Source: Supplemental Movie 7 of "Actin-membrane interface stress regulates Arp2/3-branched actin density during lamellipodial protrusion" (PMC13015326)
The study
The authors use mouse fibroblasts in which the Arp2/3 complex, which nucleates actin branches, is fluorescently labelled at its endogenous locus. They compare how adhesion to the substrate, cell shape and mechanical conditions affect branched actin at the cell edge.

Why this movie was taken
It is a long recording of a fibroblast plated on glass coated with poly-L-lysine, which attracts the cell surface electrostatically rather than by engaging integrins. The cells cannot make their own fibronectin (Fn1 disrupted). No drug is described for this movie. Single panel, greyscale: the signal is ARPC2-mScarlet, a subunit of the Arp2/3 complex, tagged on both alleles. Live confocal imaging. The printed clock runs from 30:00 to 302:00, read as minutes:seconds; with 137 frames this implies about 2 min per frame. Scale bar 10 µm.

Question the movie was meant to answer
Over several hours on poly-L-lysine, how do the cell's spread area and the distribution of Arp2/3 behave, and is there any relation between them?

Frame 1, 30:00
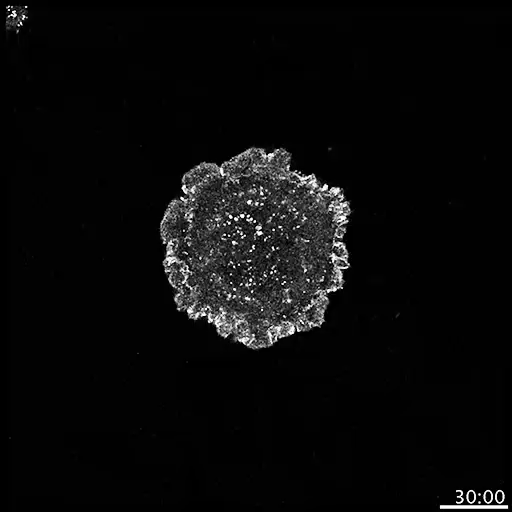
This fibroblast is spreading against a surface that holds it by charge, so it can gain contact area without the usual integrin grip. Normally Rac activates the WAVE complex at the membrane, WAVE switches on Arp2/3, and Arp2/3 nucleates branches whose growing filaments push out a lamellipodium. Integrin adhesions feed Rac and couple the network to the substrate, while myosin contractility and membrane tension oppose spreading. Poly-L-lysine, with no fibronectin made by the cell, removes much of the integrin input, although serum or other matrix proteins could restore some. The movie asks whether Arp2/3 placement changes as spread area changes over hours. ARPC2 reports where the complex is, not filament density or nucleation rate.

At 30 minutes the cell is unpolarised, a near-round disc roughly 28–30 µm across (about 635 µm²). Arp2/3 is enriched around the whole perimeter, but not as one smooth band: the margin is broken into lobes a few micrometres wide, many with bright rims and bright clefts between them. These are probably small, competing lamellipodia or ruffles; flattened blebs rebuilding their cortex could look similar, and one frame cannot separate them. Bright puncta beneath the cell centre are probably Arp2/3 on endosomes or at endocytic sites, a pool separate from the edge.

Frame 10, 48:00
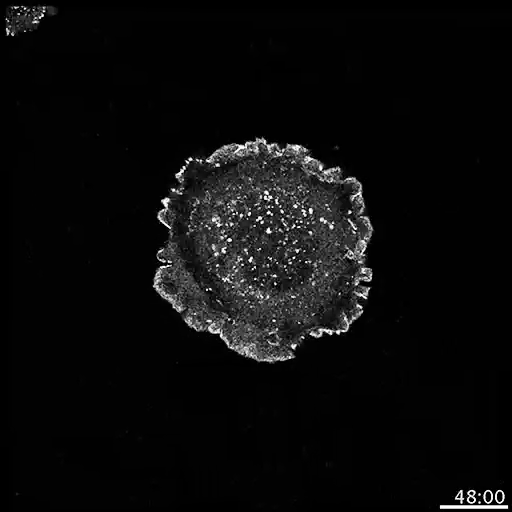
The fibroblast keeps spreading on all sides while Arp2/3 draws into a more distinct marginal zone. Its diameter rises steadily from about 28 to 33 µm, roughly a quarter to a third more area, so limited integrin input has not stopped early expansion. Lobes change shape and position between successive 2-minute frames, as expected if local protrusions extend, stall and are replaced without one side winning. By the end, a broader, fan-like lobe carries Arp2/3 along its front, which favours lamellipodia over blebs, though the sampling is too slow to exclude blebs elsewhere.

From about 38–42 minutes, an Arp2/3-poor belt opens behind much of the edge and becomes nearly continuous by 48. It is probably an early lamella, where branches have been dismantled and filaments rearranged into bundles or arcs under myosin; a thin region holding little cytoplasm would also look dark. So far, area grows with Arp2/3 still around the whole perimeter, but this does not show which drives the other.

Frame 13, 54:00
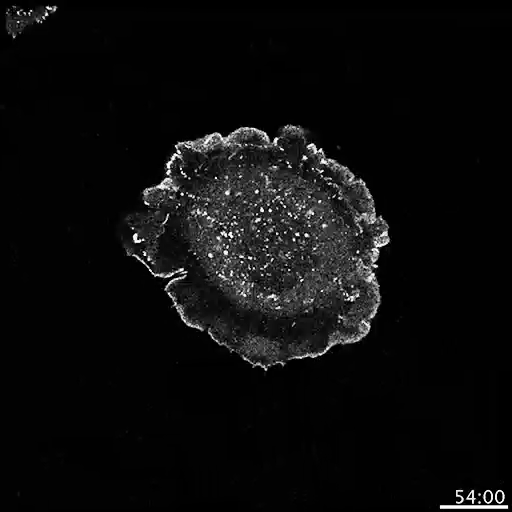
The fibroblast is losing its radial symmetry as part of its edge changes from competing lobes into broader sheets. Its spread area rises by about a fifth in 6 minutes and the cell reaches roughly 40 by 36 µm. Growth is uneven: much of the perimeter gains 2–3 µm, while one lobe pushes out about 5–6 µm. On the flank beside it, a lobe withdraws by up to about 3 µm around 52 minutes before a wider sheet refills that margin by 54, so the cycle of retreat and extension there leaves almost no net gain.

Along this sheet Arp2/3 narrows to a thin, nearly continuous line, with a much wider Arp2/3-poor belt behind. Branching is probably confined to the membrane where WAVE is active, with the complex released soon after; a very thin sheet could also lower the signal behind. The opposite margin keeps small lobes filled with diffuse Arp2/3, so both edge states coexist in one cell. A cleft lined by Arp2/3 separates the sheet from the far-reaching lobe, whose faint outer tip may be lifting out of focus. Area and Arp2/3 layout change together here, without showing cause.

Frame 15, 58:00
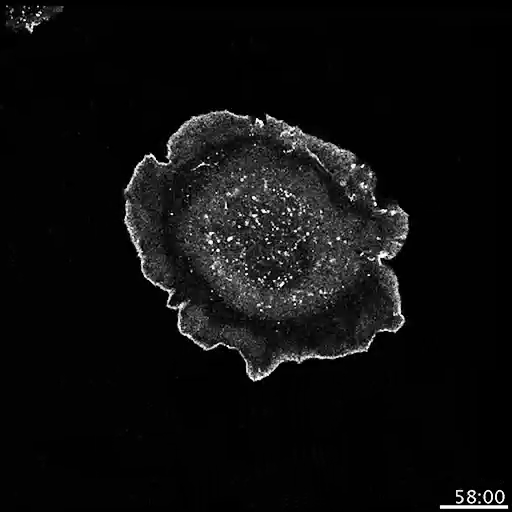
Part of the fibroblast's first broad sheet fails and is rebuilt within minutes, while the rest of the perimeter keeps growing, so spread area still rises by about a fifth from 54 to 58 minutes. By 56 minutes the sheet has retreated by about 2–3 µm along its outer part, and its continuous Arp2/3 line has broken into patches between short lobes. Two minutes later that stretch has advanced again by about 2–3 µm behind a restored thin line, and much of the formerly lobed margin has also become smooth sheet. The cell now measures about 42 by 40 µm.

Collapse and recovery this fast suggest that protrusions repeatedly lose and regain the balance between branched-actin assembly and retraction, probably by myosin pull or membrane tension on weakly anchored sheets. One pointed tip stays put while the edge beside it withdraws, so it is probably a local attachment.

Conversion is incomplete: one margin keeps patchy Arp2/3 and a bright inner ridge, perhaps a ruffle fold or former edge. Continuous edge Arp2/3 thus accompanies extension here, but 2-minute sampling cannot show which comes first.

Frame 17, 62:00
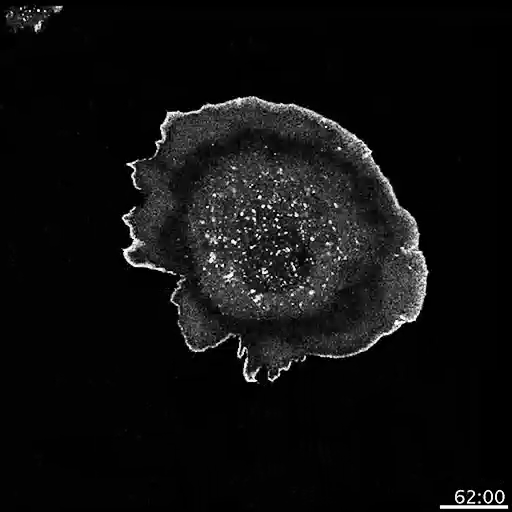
The fibroblast now advances on one side while the other gives way, so its margin has swapped roles. The flank that was patchy and ruffled becomes a continuous sheet by 60 minutes: its inner ridge disappears, which fits a transient ruffle or former edge, and the neighbouring cleft largely fills in. By 62 minutes much of this arc has gained about 2–4 µm behind an Arp2/3-rich rim, and more where the cleft has filled.

The opposite flank, smooth at 58 minutes, splits into lobes and then retreats by up to 3–4 µm between pointed tips that stay far out. Those tips are probably local attachments, with tension bowing the free edge inward between them. A nearby lobe first widens, then is cut into narrow fingers.

Retreating edges still carry a bright Arp2/3 line, which qualifies my last note: continuous edge Arp2/3 is not specific to extension. Branching may persist there but lose to retraction, or folded membrane may concentrate the signal. Gains clearly outweigh losses: the cell spans about 45 by 42 µm and its spread area grows by about 12%. Earlier reversals make lasting polarity uncertain.

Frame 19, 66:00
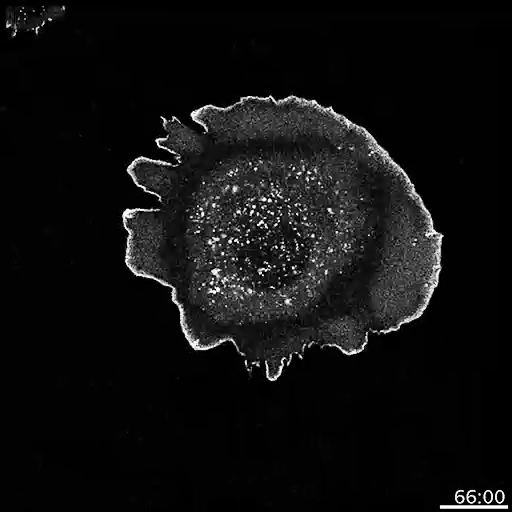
The fibroblast keeps advancing on the same flank as in the last interval while its opposite side splits, so the asymmetry has held for about 6 minutes. The advancing arc gains about 2–3 µm, its cleft flattens to a small step, and the cell now spans about 47 by 42 µm. Losses elsewhere offset part of this gain.

On the failing side, clefts cut a former sheet into separate lobes but stop near the Arp2/3-poor belt, while several tips stay far out. Retraction is probably consuming the branched lamellipodium between attachments down to a firmer lamella. The lower margin still cycles: one fingered region fills into a lobe by 64 minutes, then breaks up again.

Behind the bright rim of the advancing sheet, diffuse Arp2/3 now extends up to about 9 µm before the belt. This weakens my idea of very prompt release at the edge: branches may persist during rearward flow, although unbound complex would look similar.

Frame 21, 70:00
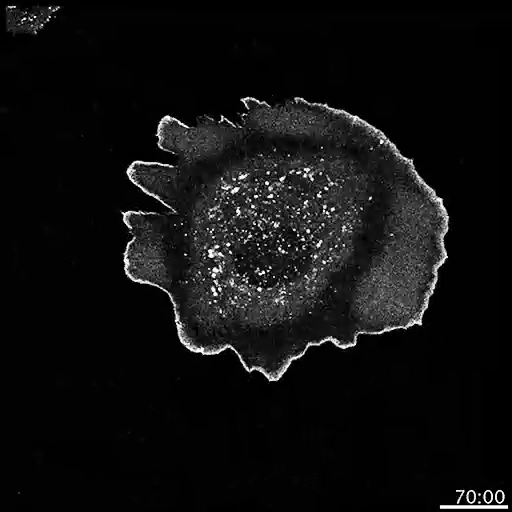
The fibroblast is redistributing its edge more than enlarging: it still spans about 48 by 42 µm, so spreading has slowed. The advancing flank gains about 2–3 µm along its upper part, but lower down it stalls and becomes scalloped between points, as if tension again bows the edge between attachments.

Elsewhere the fibroblast swaps gains for losses. By 68 minutes its fingered lobe has filled in and joined the upper sheet; by 70 that junction has withdrawn about 2–3 µm, leaving a ragged, patchy Arp2/3 edge. A small lower lobe loses its bright rim at 68, then lies shorter with the rim restored by 70. So some retreats do involve reduced edge Arp2/3, unlike those at 62 minutes, although lifting out of focus could also dim the rim. Nearby, fingers fill into a rimmed triangular lobe.

Beneath the stalled flank, the inner limit of diffuse Arp2/3 moves about 2–3 µm inward and a dimmer strip appears behind the rim. This suits branches carried rearward, though thickness changes could mimic it.

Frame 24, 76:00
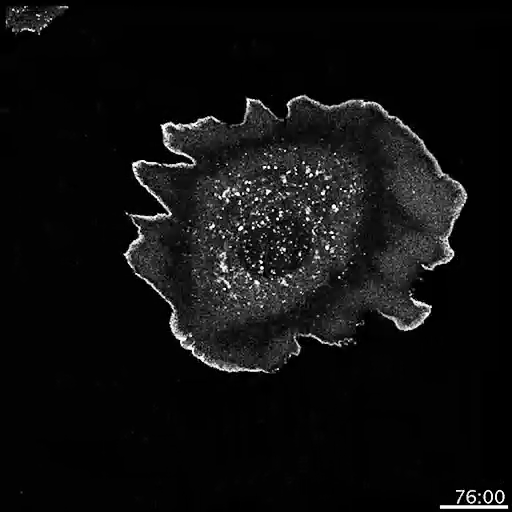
The fibroblast's leading flank is breaking up: its upper part keeps advancing while the lower part collapses, so the protruding sector narrows. A blunt front there gains about 3 µm, stretching the cell to roughly 50 µm long and 41 µm wide, but withdrawal elsewhere leaves little clear net growth.

The collapse comes in bouts. The lower corner notches at 72 minutes and is largely rebuilt by 74, as another cleft opens higher up. By 76 that cleft has nearly closed, while the lower margin withdraws into a ragged gap beside an Arp2/3-rimmed lobe that is probably locally attached. The gap's edge has almost no Arp2/3 line, supporting a link between some failures and lost branching, though lifting or folding remains possible.

An Arp2/3-poor streak runs from the belt toward the former cleft, splitting the diffuse zone, perhaps marking thin or tensed cytoplasm. Opposite, the ragged upper edge becomes rimmed fingers, then a continuous sheet, so recovery accompanies restored edge Arp2/3.

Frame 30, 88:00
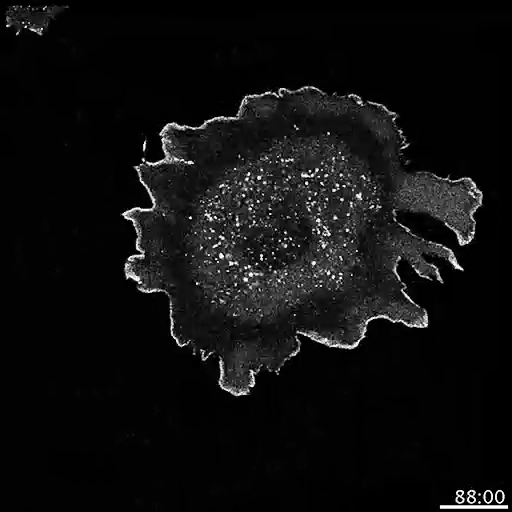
The fibroblast's leading flank comes apart into separate lobes, ending its brief directional lead. The lower lobe first widens by 78 minutes. By 80 the shoulder above the blunt front retreats several micrometres along a faint, poorly rimmed edge, and clefts then cut in on both sides. By 84 three lobes stand apart, with clefts reaching the Arp2/3-poor belt but not crossing it, which again suggests a firmer lamella there.

One cleft opens near the Arp2/3-poor streak seen at 76, so that streak probably marked a thin or strained line. The upper lobe becomes a paddle, still filled with diffuse Arp2/3 and brightest at its tip. The middle lobe frays, loses much of its rim and shrinks to narrow forks by 88, probably withdrawing between attachments.

Meanwhile the opposite upper margin fills its notches behind continuous Arp2/3. Span reaches about 53 by 45 µm, but with such deep clefts it overstates spread area, which has probably changed little.

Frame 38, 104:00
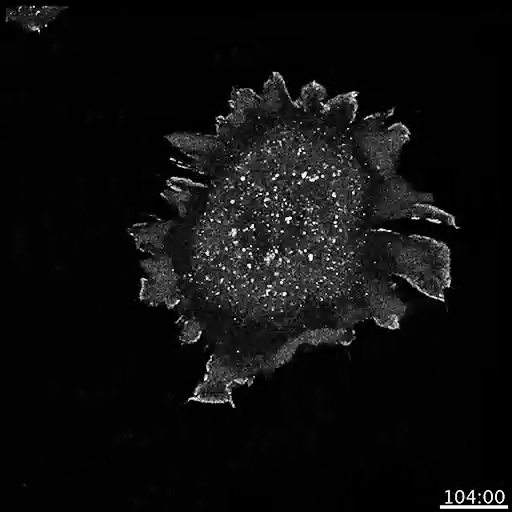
The fibroblast has moved from patchwork losses to fragmentation around its whole perimeter, and the Arp2/3 rim that bordered its sheets weakens as this happens. Edge Arp2/3 falls by about a third between 88 and 104 minutes while the puncta and central signal hold steady, so bleaching is an unlikely explanation. The fairly continuous upper sheet of 88 minutes is notched by 94 and reduced to separate, petal-like lobes by 102–104. Span becomes about 49 by 50 µm, but the gaps between lobes bring spread area down by about 8%.

Lobes turn over within a few minutes. The paddle loses its crisp rim while shortening between 90 and 94; a large rimmed triangular lobe occupies that flank at 98 but is frayed by 102, and a new lobe fills just below by 104. Branched-actin protrusion probably still restarts readily but cannot hold ground against tension on weak attachments.

Arp2/3 now marks mainly lobe tips and sides. Along the lower margin, its thin line gives way by 104 to a blurred band, perhaps folded or lifted membrane. Upper-left clefts now cut almost to the central cytoplasm, so the Arp2/3-poor belt is not the firm barrier I proposed.

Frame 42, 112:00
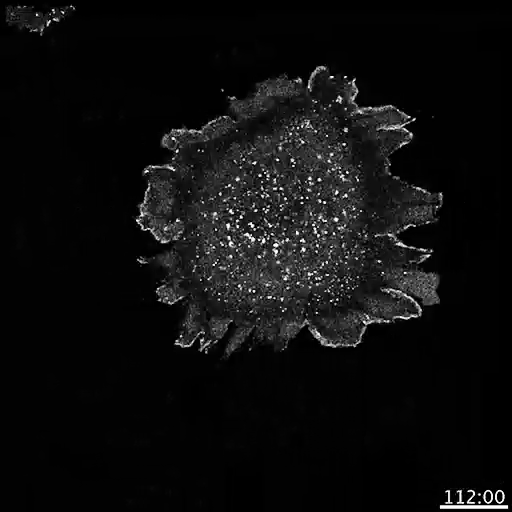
The fibroblast keeps losing ground, though only slightly: its span falls from about 49 by 50 µm to 45 by 43 µm and deep clefts remain, but gains elsewhere leave spread area only 2–3% smaller.

Most loss is along the lower margin, in stages. The Arp2/3-rimmed tip there withdraws about 3 µm by 106 minutes, leaving blunt lobes with diffuse Arp2/3 and mostly no rim. From 106 to 110 these shrink in width and body while narrow points, one still rimmed at 108, keep much of the reach; by 112 the points have withdrawn about 3–4 µm to short fingers. Here rim loss precedes most of the withdrawal, as if branching stops at the membrane before tension pulls in a still-attached sheet. The Arp2/3-poor belt behind also narrows, so probable lamella is lost too.

Protrusion still restarts. The upper petals merge into a rimmed sheet by 110, but part of it is dim-edged and shorter by 112. The large lower flank lobe collapses after 108, yet fresh rimmed lobes fill beside it by 112.

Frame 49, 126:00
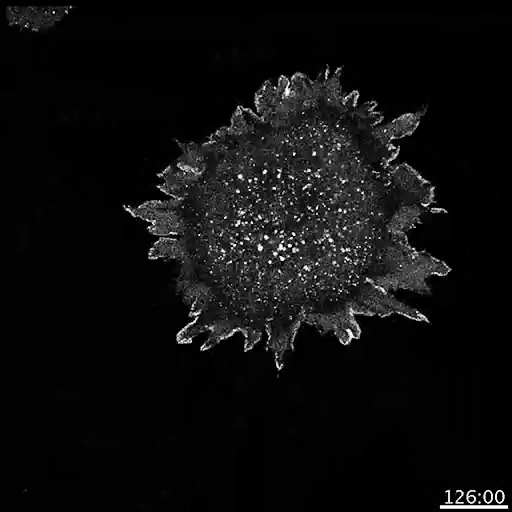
The fibroblast goes on shrinking until about 120 minutes, losing roughly a tenth of its spread area, then regains part of that loss without truly re-spreading; by 126 it is about 6% smaller than at 112. Its margin settles into a ring of smaller, short-lived, often pointed lobes, and narrow tips account for much of the rise in span to about 48 by 45 µm. The central cytoplasm keeps a similar extent and becomes rounder, and the Arp2/3-poor belt thins on the right flank.

Branched-actin protrusion probably restarts readily but fails to consolidate. On the right flank, a broad lobe rimmed with Arp2/3 at 114 minutes is shorter and nearly rimless at 116, and mostly gone by 118, again linking rim loss to withdrawal. Just below, the next lobe is rounded and rimmed at 122, then frayed into fingers at 124. A bright fragment left beyond the edge at 126 is probably a tip still attached by a dim fibre.

Rim loss is not always terminal: the dim upper sheet of 112 carries small rimmed scallops by 114. Arp2/3 therefore still reaches the edge, but in short arcs that hold little area.

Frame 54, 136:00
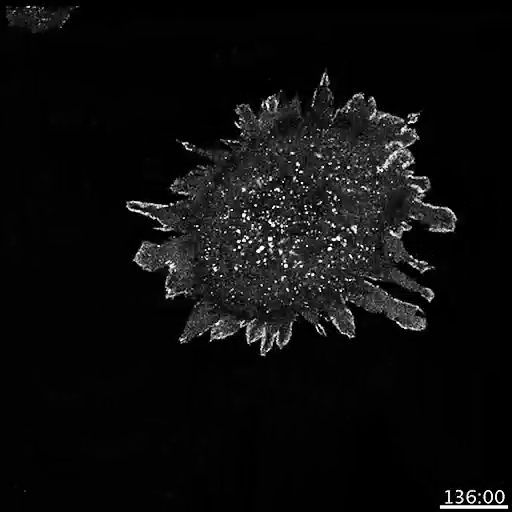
The fibroblast still protrudes all round without regaining area; its broader lobes are now being reduced to fingers. Span is about 48 by 42 µm, close to before, but the clefts between fingers are wide, so true spread area has probably slipped slightly.

Failure takes two forms. A broad upper-left lobe, diffuse and weakly rimmed at 128 minutes, is mostly gone by 130, again fitting weak branching at the edge before collapse. On the left flank, a lobe that is a faint wedge at 128 refills into an Arp2/3-rimmed paddle by 132, then narrows by 136 to a finger whose two bright sides nearly meet while its tip stays out. Here the sides come in with Arp2/3 still present, probably drawn by tension around an anchored tip, so rim loss is not required.

A bright upper-right ridge lasts from 130 to 136, probably folded membrane. The Arp2/3-poor belt becomes patchy as puncta reach nearer the finger bases, consistent with further lamella loss, although cell-body thickness could contribute.

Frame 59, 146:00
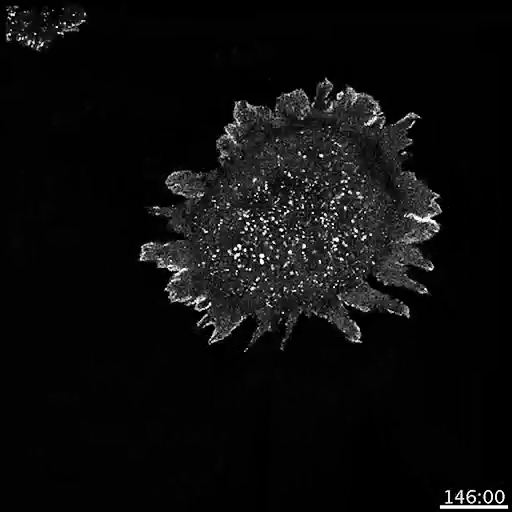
The fibroblast is still cycling rather than re-spreading: its span slips from about 49 by 43 to 45 by 41 µm as long fingers retract, and although blunter lobes fill some gaps, spread area falls by about 5%.

Protrusions last only one or two frames. On the right flank, the finger widens into a broad lobe by 138 minutes, then breaks up by 140. Just below, thin, dim fingers fill into a large lobe with an Arp2/3 rim at 140, but are fingers again by 142, so branching probably restarts around persisting tips before tension reopens the gaps. The lower petals merge by 138, then decline to sparse spikes with little rim by 146.

At the upper right, the bright ridge largely disappears by 138, as expected of a fold. A sheet fills this flank by 142 with an Arp2/3-poor belt behind it. The sheet frays by 146 but the belt remains, so the lamella loss I inferred is at least locally reversible, unless the belt marks only thinness.

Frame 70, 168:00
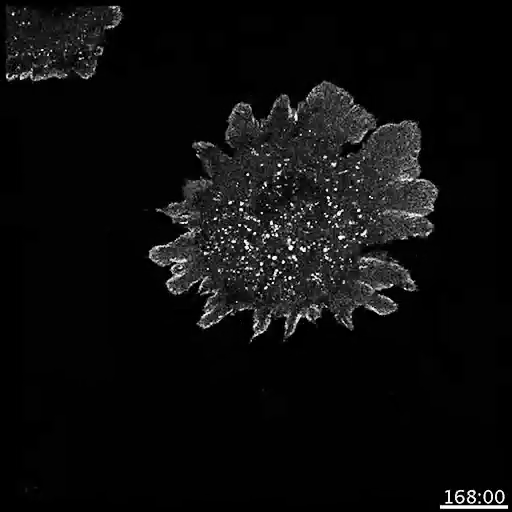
The fibroblast now rebuilds broad protrusions on its upper-right side while the rest stays fingered, so the cycling becomes asymmetric again. Span slips from about 45 by 41 to 43 by 39 µm, and the newly filled clefts do not make up for fingers lost elsewhere: spread area falls by about 7%.

The key finger keeps its reach and thin shape until 160 minutes, then widens into an Arp2/3-rimmed lobe by 164 and a paddle about 8 µm wide by 168. This supports branching restarting around an attached tip. The neighbouring top petals merge into a sheet by 164, which partly splits by 168. Opposite, rimmed lower-left lobes at 158 are dim-edged and shorter at 160, then recover only as rimmed fingers, again pairing rim loss with collapse.

The upper-right Arp2/3-poor belt fades after 150, and diffuse Arp2/3 now reaches the cell body behind broad lobes. Belt loss therefore need not mean failing protrusion, weakening my link between lamella loss and shrinkage. A neighbouring cell's rimmed margin advances about 5 µm without contact.

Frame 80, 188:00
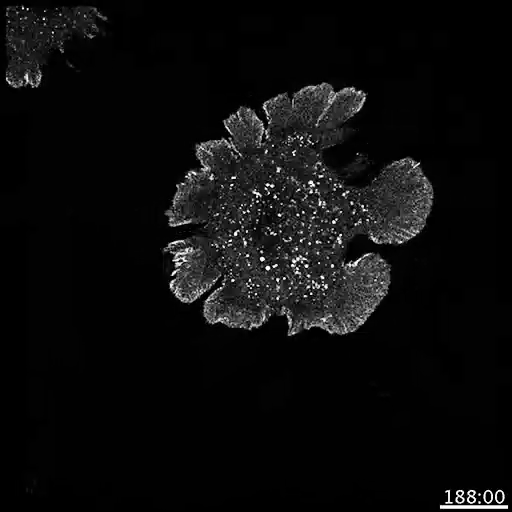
The fibroblast consolidates many fingers into fewer, broader lobes, yet still shrinks: its span slips from about 43 by 39 to 40 by 37 µm and its spread area falls by about 8%, because filled clefts below and on the left do not offset a large new gap at the upper right.

On the right flank, neighbouring fingers keep bright Arp2/3 seams until 180 minutes, then join into one fan by 182. The seams were probably two active edges pressed together or overlapping. By 188 the fan is about 12 µm wide on a narrower neck, with diffuse, faintly streaked Arp2/3 throughout, consistent with a branched network filling the lobe. The lower-right lobes merge similarly by 184.

The adjacent upper-right paddle fails instead. It has narrowed to a finger by 182 but stays Arp2/3-filled, with a rimmed tip, until 184; by 186 it is dim and rimless, and by 188 it is gone, leaving dim remnants, perhaps lifted membrane. Broad Arp2/3 filling therefore did not secure it, and its failure took only a few minutes. The neighbouring cell also loses a corner by 188, so unstable protrusion is not peculiar to this fibroblast.

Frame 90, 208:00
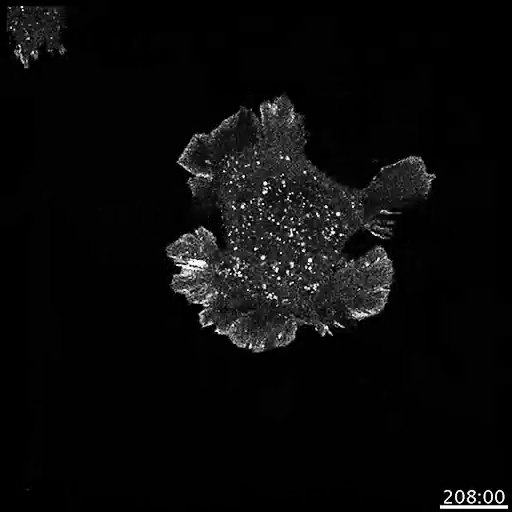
The fibroblast is losing area while its reach holds at about 39 by 38 µm, because an entire sector of its edge stops protruding. At the upper right, the failed paddle's gap becomes a smooth concave edge by about 194 minutes, with almost no Arp2/3 rim, and it stays that way until 208. An actin cable under tension between attached lobes probably holds this arc. Earlier gaps often refilled within minutes, so my claim that protrusion restarts readily no longer holds everywhere.

Wide, Arp2/3-filled lobes still fail abruptly. The right fan persists on its narrow neck until 204, then loses its lower half by 208, leaving thin Arp2/3-bearing bars, probably folds or remnants still attached. Along the lower margin, lobes join into a broad sheet by 204, but part breaks into short spikes by 208.

A left lobe dims and disappears, while bright lower-left seams suggest pressed or folded edges rather than extra branching. The neighbouring cell also retracts.

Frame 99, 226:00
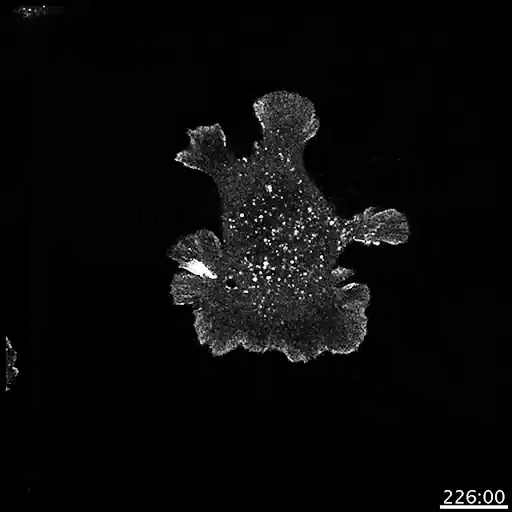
The fibroblast swaps failing lobes for new ones and comes out smaller. Its spread area rises slightly to about 212–214 minutes, falls by about 13% by 224 as lobes disappear, and has barely begun to recover by 226, when the span is about 36 by 40 µm. The right paddle dims in place by 210, with Arp2/3 lingering at its tip, and is only a faint streak by 214; peeling or thinning over anchored remnants fits this better than uniform inward pulling.

Beside it, the thin bars fill into a rimmed lobe by 214 and a paddle about 10 µm long by 226, so those bars were not just remnants, as I suggested, but could seed new protrusion. The lower-right lobe also collapses by 218; by 226 the frayed lower margin has become a sheet roughly 25 µm wide, filled with diffuse Arp2/3. This rebuilding does not yet replace the lost area.

Smooth, weakly rimmed concave edges now lie on both flanks, probably under tension between lobes. The lower-left seam thickens into an intense wedge, probably overlapping or compressed edges, though local Arp2/3 accumulation remains possible.

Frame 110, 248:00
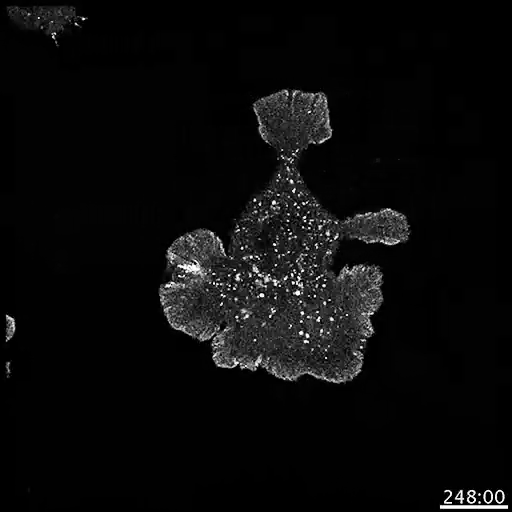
The fibroblast is shifting its spread area rather than regaining it: the upper body narrows while the lower half broadens, so total area rises briefly around 238 minutes but ends within a few per cent of where it began, as its span reaches about 37 by 43 µm. The upper-left lobe loses its Arp2/3 rim and thins to a dim finger by 234 minutes, is faint by 240 and gone by 244, again pairing rim loss with failure. Smooth, weakly rimmed arcs then close in on both sides, probably under contractile tension, and squeeze the top lobe's base from about 8 to 2–3 µm.

Yet that lobe stays out, widens and keeps an Arp2/3 rim beyond its thin neck, so branching is probably sustained locally by an attached lobe. The lower margin still frays and refills, but ends about 3 µm farther out, and the lower side lobes enlarge. Arp2/3 puncta spread several micrometres downward, suggesting cytoplasm follows the broader sheet.

The bright left wedge thins, returns and breaks up, favouring changing folds or overlap over a stable accumulation.

